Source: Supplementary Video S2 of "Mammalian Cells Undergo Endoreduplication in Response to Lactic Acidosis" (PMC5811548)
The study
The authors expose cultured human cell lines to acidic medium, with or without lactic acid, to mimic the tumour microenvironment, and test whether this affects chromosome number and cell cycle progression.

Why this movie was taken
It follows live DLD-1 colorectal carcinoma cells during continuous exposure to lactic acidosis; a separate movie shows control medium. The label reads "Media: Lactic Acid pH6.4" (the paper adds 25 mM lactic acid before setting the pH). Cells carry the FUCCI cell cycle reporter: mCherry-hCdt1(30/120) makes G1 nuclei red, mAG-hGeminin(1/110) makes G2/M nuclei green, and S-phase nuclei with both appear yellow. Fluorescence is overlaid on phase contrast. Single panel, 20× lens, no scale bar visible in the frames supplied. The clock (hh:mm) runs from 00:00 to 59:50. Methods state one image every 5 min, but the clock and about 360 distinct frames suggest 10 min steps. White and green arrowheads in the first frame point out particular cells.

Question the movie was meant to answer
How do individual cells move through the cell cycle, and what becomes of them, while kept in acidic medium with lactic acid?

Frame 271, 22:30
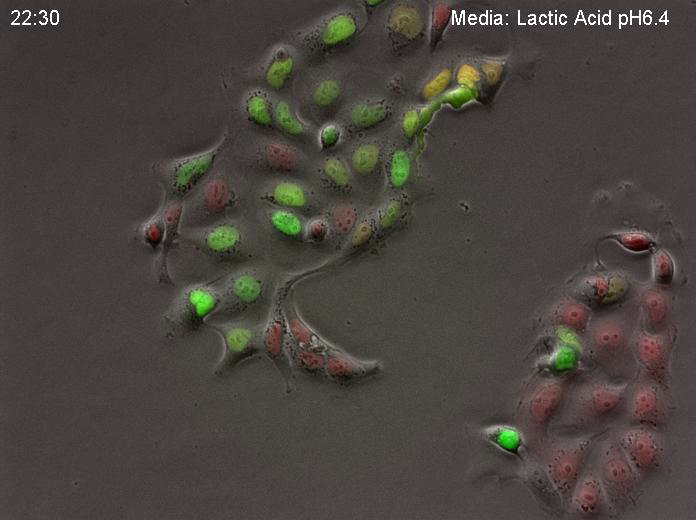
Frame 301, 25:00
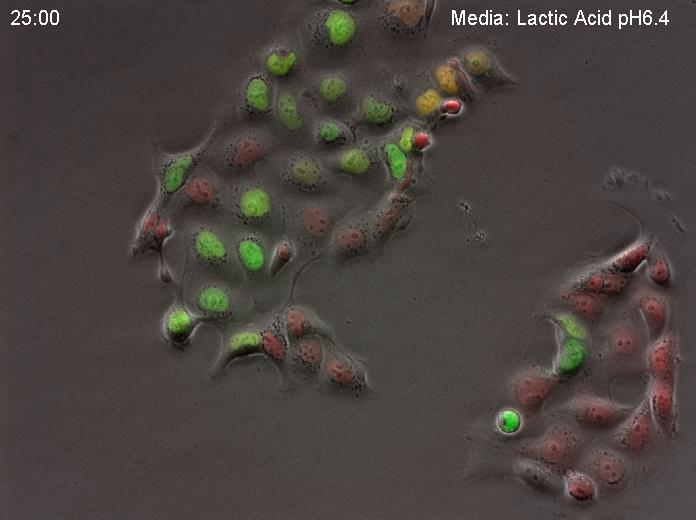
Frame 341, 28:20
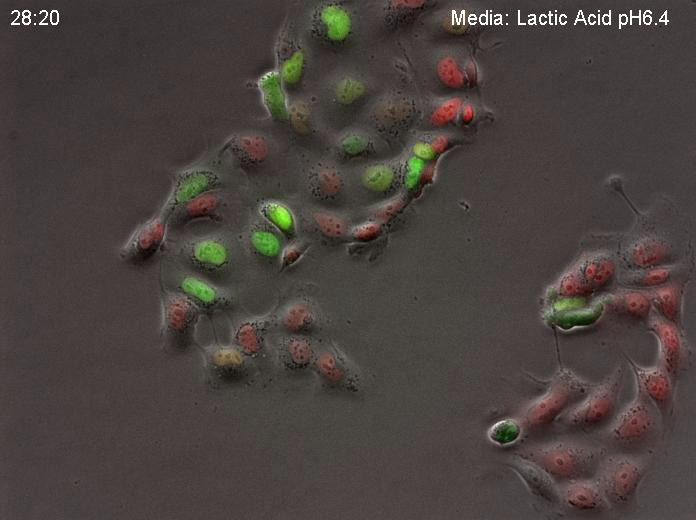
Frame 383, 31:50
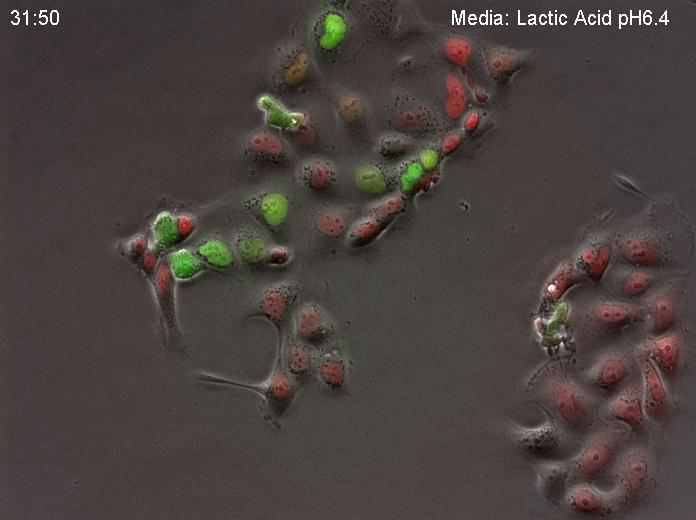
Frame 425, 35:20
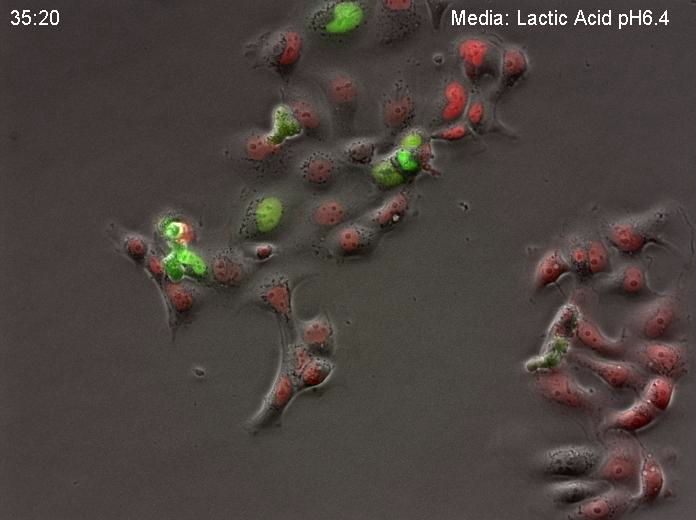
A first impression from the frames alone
Stalled mitotic cells crawl, elongate and bleb for hours, and geminin falls gradually instead of abruptly. Seen: the white-arrowhead cell loses geminin within about 30 min, but the upper-margin cell dims from 28:20 to 39:40 while becoming a rod and a curling body, and the left-corner cell dims over about 20 h. Both end near two small Cdt1-positive bodies. Established: slow loss of APC/C substrates during arrest is typical of slippage, which normally leaves one cell. Inference: leaky APC/C activity combined with unstable cortical contraction might split a cell in two without proper anaphase, as a mechanical rather than spindle-directed cut. Such products could carry very unequal DNA. Death with fragmentation is the main alternative.

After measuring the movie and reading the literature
A few acid-stressed cells stay misshapen in mitosis
In one field of bowel-cancer cells kept in acidic, lactate-rich medium, four of four cells that could be timed from start to end stayed in an irregularly shaped, mitosis-like state for about 3 to 20 hours, against roughly 30 to 110 minutes in eight control cells, but without chromosome images the way they split, or why, cannot be told.

What could not be done comes first. There is no chromatin, spindle, cyclin B or caspase signal, so how these cells split cannot be tested. I also made no census of mitoses, no shape score and no control decay curve, and no calls remain.

Cells normally round up for mitosis and divide within an hour or two. In this one acid-treated field, six of six followed cells instead have green reporter throughout the body, implying nuclear envelope breakdown, and stay lobed, rod-like or curling for hours. Four have a readable start and end: about 2.7, 7-8, 11.5-12 and 20.5 h. Eight control events took about 30-110 min. These six were chosen from the lead and its neighbours. The control search favoured fast events and covers 24 h.

Several results cut the claim down. Shape loss is not unique to acid: about 2 of 8 control events, and two or three further large control cells, were lobed or blebbing. One acid-treated cell stayed round, faded and flattened as a single cell. The white-arrowhead cell, the lead's normal case, is itself worm-shaped. The left corner holds three cells, one of which returns to red with no visible mitosis, as the paper describes.

Geminin does fall slowly, but not in one way. The upper-margin cell shows a plateau and then loss over 3-4 h; cell B fades over about 12 h. An interphase nucleus, steady for 20 h, then faded over several hours too, so gradual loss does not mark these mitoses or prove leaky APC/C. Green also jumps when acid is washed out, so brightness may depend on pH.

Two red bodies follow in two tracked cells, and by position in a third. One body from the upper cell spread for hours, which speaks against immediate fragmentation there. Cell B's red did not rise by measurement, so death remains open for it. Late anaphase in a misshapen cell is my preferred route; a mechanical cut is unlikely but not excluded.

Outside this field I found one possible case, in S4. The paper's Fig. 4b follows two of these cells and reports long G2/M, late division and daughter death, but not mitotic shape or duration. The nearest opened work shows writhing mitosis after microtubule and Aurora B inhibition. What is left as new is small: similar-looking long mitoses, in a few cells, under acid plus lactate with no spindle drug. Whether acid causes them is untested.

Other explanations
1. Late true anaphase and cytokinesis in a misshapen cell, about 50% as the route of splitting. For: last 14.5k lost in 80 min in the upper cell, compact red pairs, one product that spread. Against: B's near-continuous loss over 12 h. Untested: chromatin.

2. Death with fragmentation: about 25% for B and the lower island, about 5-10% for the upper cell. For: debris, raggedness, no measured red rise in B, authors score the upper cell's daughters dead at 56:00. Against: a body re-attached and spread for hours. Untested: caspase.

3. Dimming not due to degradation, 30% as a contributor. For: green brightens strikingly within about 20 min of the switch to pH 7.4, so pH or acquisition may set brightness; phase halo and weak synthesis may add. Against: an interphase neighbour stayed bright for 20 h.

4. Gradual geminin loss as a general feature under acid, 40%. For: the reference nucleus and cell C also fade over hours.

5. Light damage or large or polyploid cell size, 25% as contributors. For: large control cells deform too; light-prolonged mitosis is known (PMC10620154, abstract only).

6. Overlap or tracking error, 20% for details: A's products and the lower island.

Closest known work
Nearest opened, besides the source: PMC12750452 (passages). RPE1 cells with vinblastine plus an Aurora B inhibitor deform and bleb continuously in prolonged mitosis and leave with micronuclei. Same: misshapen long mitosis. Differs: drugs, no acid, no geminin.
Source PMC5811548 (opened): same cells; delayed division and later death reported.
Left as new: only that such mitoses appear in acid plus lactate with no added spindle drug, in 4 timed cells.
Abstracts only: PMC3651256 (glucose deprivation with lactic acidosis raises chromosomal instability, with abnormal mitosis; full text not read and could narrow the novelty further), PMC3772928 and PMC7098889 (cyclin B loss and slippage in arrest), PMC3763371 (Ect2 and rounding). A role of Na+/H+ exchange in rounding is recalled only; a check did not find it.

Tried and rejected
- Component tracking merged neighbours; replaced by windows.
- Bleaching: not supported by the reference nucleus up to 45 h, though that nucleus then fades by itself.
- "Gradual loss marks these cells": rejected, interphase cells fade too.
- White-arrowhead cell as normal comparator: rejected.
- Left corner as one cell: rejected.
- "Deformation is absent in control": withdrawn.
- "At least three cells give two G1-marked bodies": narrowed to 2 followed plus 1 by position; B's red was not confirmed by measurement.
- Automatic control list: false hits and bias to sharp loss.
- S3 as replicate: rejected.

